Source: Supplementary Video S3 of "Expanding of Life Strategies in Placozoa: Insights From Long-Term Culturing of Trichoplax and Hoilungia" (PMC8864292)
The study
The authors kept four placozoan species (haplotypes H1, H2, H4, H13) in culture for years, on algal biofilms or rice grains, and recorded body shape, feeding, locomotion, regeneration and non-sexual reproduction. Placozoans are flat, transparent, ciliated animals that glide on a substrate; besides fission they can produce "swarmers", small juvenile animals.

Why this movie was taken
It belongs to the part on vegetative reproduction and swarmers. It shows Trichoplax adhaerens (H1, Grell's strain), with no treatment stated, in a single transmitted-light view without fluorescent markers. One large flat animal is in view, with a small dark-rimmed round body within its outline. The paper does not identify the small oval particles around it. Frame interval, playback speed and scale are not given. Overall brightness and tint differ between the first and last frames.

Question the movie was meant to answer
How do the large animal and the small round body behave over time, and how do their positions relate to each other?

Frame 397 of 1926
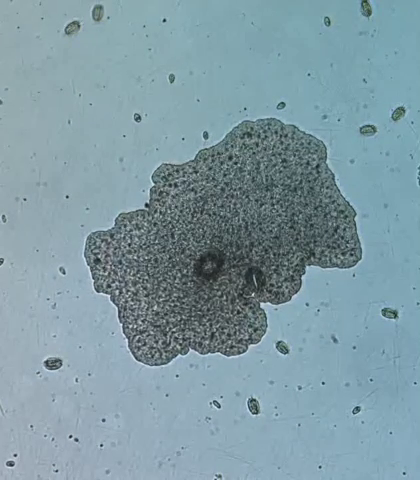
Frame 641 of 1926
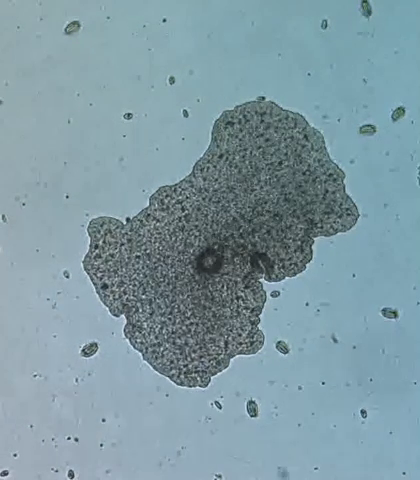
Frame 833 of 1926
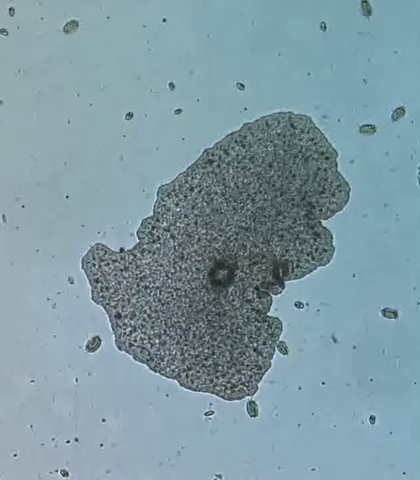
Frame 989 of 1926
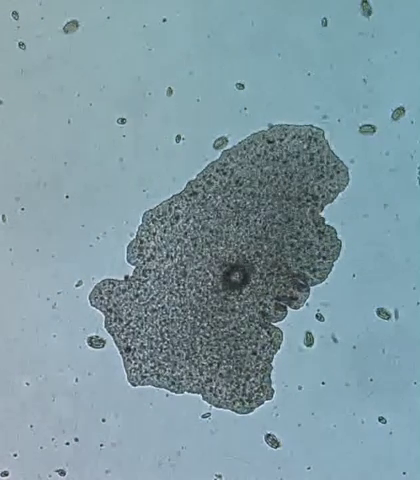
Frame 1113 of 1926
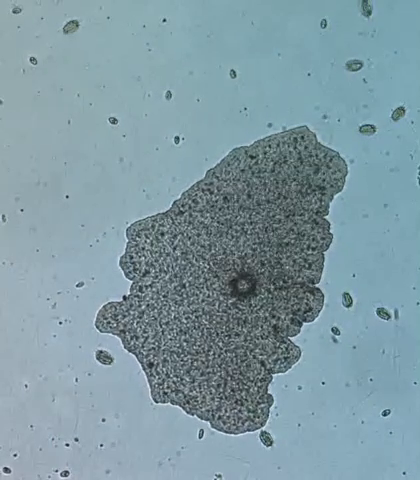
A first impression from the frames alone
Compressed margin folds into a dark-rimmed, bright-slit structure that later unfolds completely. Two neighbouring lobes press together. The tissue at the notch darkens into a compact patch around a bright slit by about 385-397, arches around the cleft by 641, and breaks into several flaps and creases by 833-989. It then flattens into one smooth lobe by 1273. The sheet therefore seems able to fold out of plane under in-plane compression and recover without visible fusion, tearing or release of a body. Reversible buckling of an epithelium driven by its own cilia would be a useful mechanical case; the notes found it but its mechanics remain unexplained.

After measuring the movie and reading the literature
A placozoan's edge creases, then flattens again
In one flat animal a stretch of edge turns into a dark-walled crease and later flattens out; that is seen, its cause is untested, and edge folds are already described as ordinary in Trichoplax.

What cannot be shown comes first. The movie has no depth and no measurement of cilia, force or contraction, so neither out-of-plane folding nor its cause can be tested. I also ran no sham test for the unfolding phase.

What is seen is one event in one animal. On the flank beside the round body a narrow bright line with dark walls appears at about frames 237-253, becomes a dark oval by 385, opens to the outside by about 529-601, breaks into several small flaps by 865-993, and flattens. The last notch is gone only by about 1429-1485. Nothing was seen to detach.

The patch is far from noise. At frame 437 it held 707 dark pixels in a 22-pixel disc, against a sham maximum of 102. While it formed, apparent local area change was -0.20, and 0 of 125 sham discs came within 70% of that. The sign then reversed. A margin that folds and opens fits best, at about 75%; flat overlap of two margins remains possible.

Several measurements speak against a simple story. The local change overshot to +0.25 instead of returning to zero. The whole animal lost 791 pixels of projected area between frames 221 and 413, and the fold disc accounts for only about a third of that, so wider contraction or reshaping was going on as well. A second narrow notch, on the right at frames 53-97, opened without dark walls. A faint line before the patch formed suggests a closed cleft came first rather than sudden buckling of a smooth edge.

The full sequence was found in 0 of 4 other movies opened. Video 1 shows a closed cleft between lobes that becomes an open notch, under other lighting and without dark walls. Video 8 has only the authors' label 'folded lower layer' in another body form. Videos 2 and 4 cannot test it. Figure 4D of the source paper, a still, shows a very similar dark-walled cleft without comment; the text passages returned do not discuss it. Supplementary Images 1-8 and Figures 2, 3 and 5-9 were not opened.

Edge folds are known. A 2015 Trichoplax study lists folding among ordinary movements on glass and states that invaginations along the edge are folds; two other papers mention buckling or folding in passing. Only the staged opening of this one crease remains unreported in what I read, and a single event cannot establish it.

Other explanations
(1) Two flat margins overlapping (about 15%, or as a component): would darken tissue and reduce projected area; the slit with dark walls on both sides and the later flaps argue against it, but only optical sections can decide. (2) Local contraction or cell thickening without a fold (about 8%): fits the wider fall in animal area; against, a gap that joins the outside and sharp flap outlines. It could also help cause a fold. (3) Forming swarmer, fission or tear (about 1%): against, nothing seen to detach and the edge is smooth at the end. (4) Imaging artefact (<1%): against, it lasts hundreds of frames at steady exposure after about 221 and moves with the tissue. Causes (ciliary traction, contraction, drag by the neighbouring round body) cannot be told apart.

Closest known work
Nearest: PMC4558020 (opened in part; Coordinated feeding in Trichoplax, 2015): on glass without food the animals glide, rotate, change shape and fold, and 'Invaginations along the edge (arrows) are folds'. Same species, edge folds in transmitted light; the passages read do not follow one fold from formation to flattening. PMC10089153 (in part): 'out-of-plane buckling of the animal' is treated as an area-measurement error; no single fold described in the passages read. PMC11922247 (in part): 'rotation, folding and curling movements'. PMC10133484 (in part): area changes over feeding cycles and folding into lumps in high glutamate; relevant to the area dip. PMC5771587 (in part): 'unfolded areas' in passing. From memory only, not found by searches 23-29, 32, 33: work on cilia-driven folding in Trichoplax; a lead, not a test. Left as new: only the staged opening of one crease, n = 1.

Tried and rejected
Whole-frame dark-blob detection rejected because the fold blob merges with the round body at 401-641; replaced by a fixed disc, whose centres follow the fold by hand and not the tissue. A first optical-flow run gave no output and was rerun with another method. Not done: sham test of the unfolding phase, systematic test of every other notch, crease spacing against thickness (no scale or depth). A second swarmer was rejected because the patch flattens. Flow values are apparent projected strain, not tissue strain.

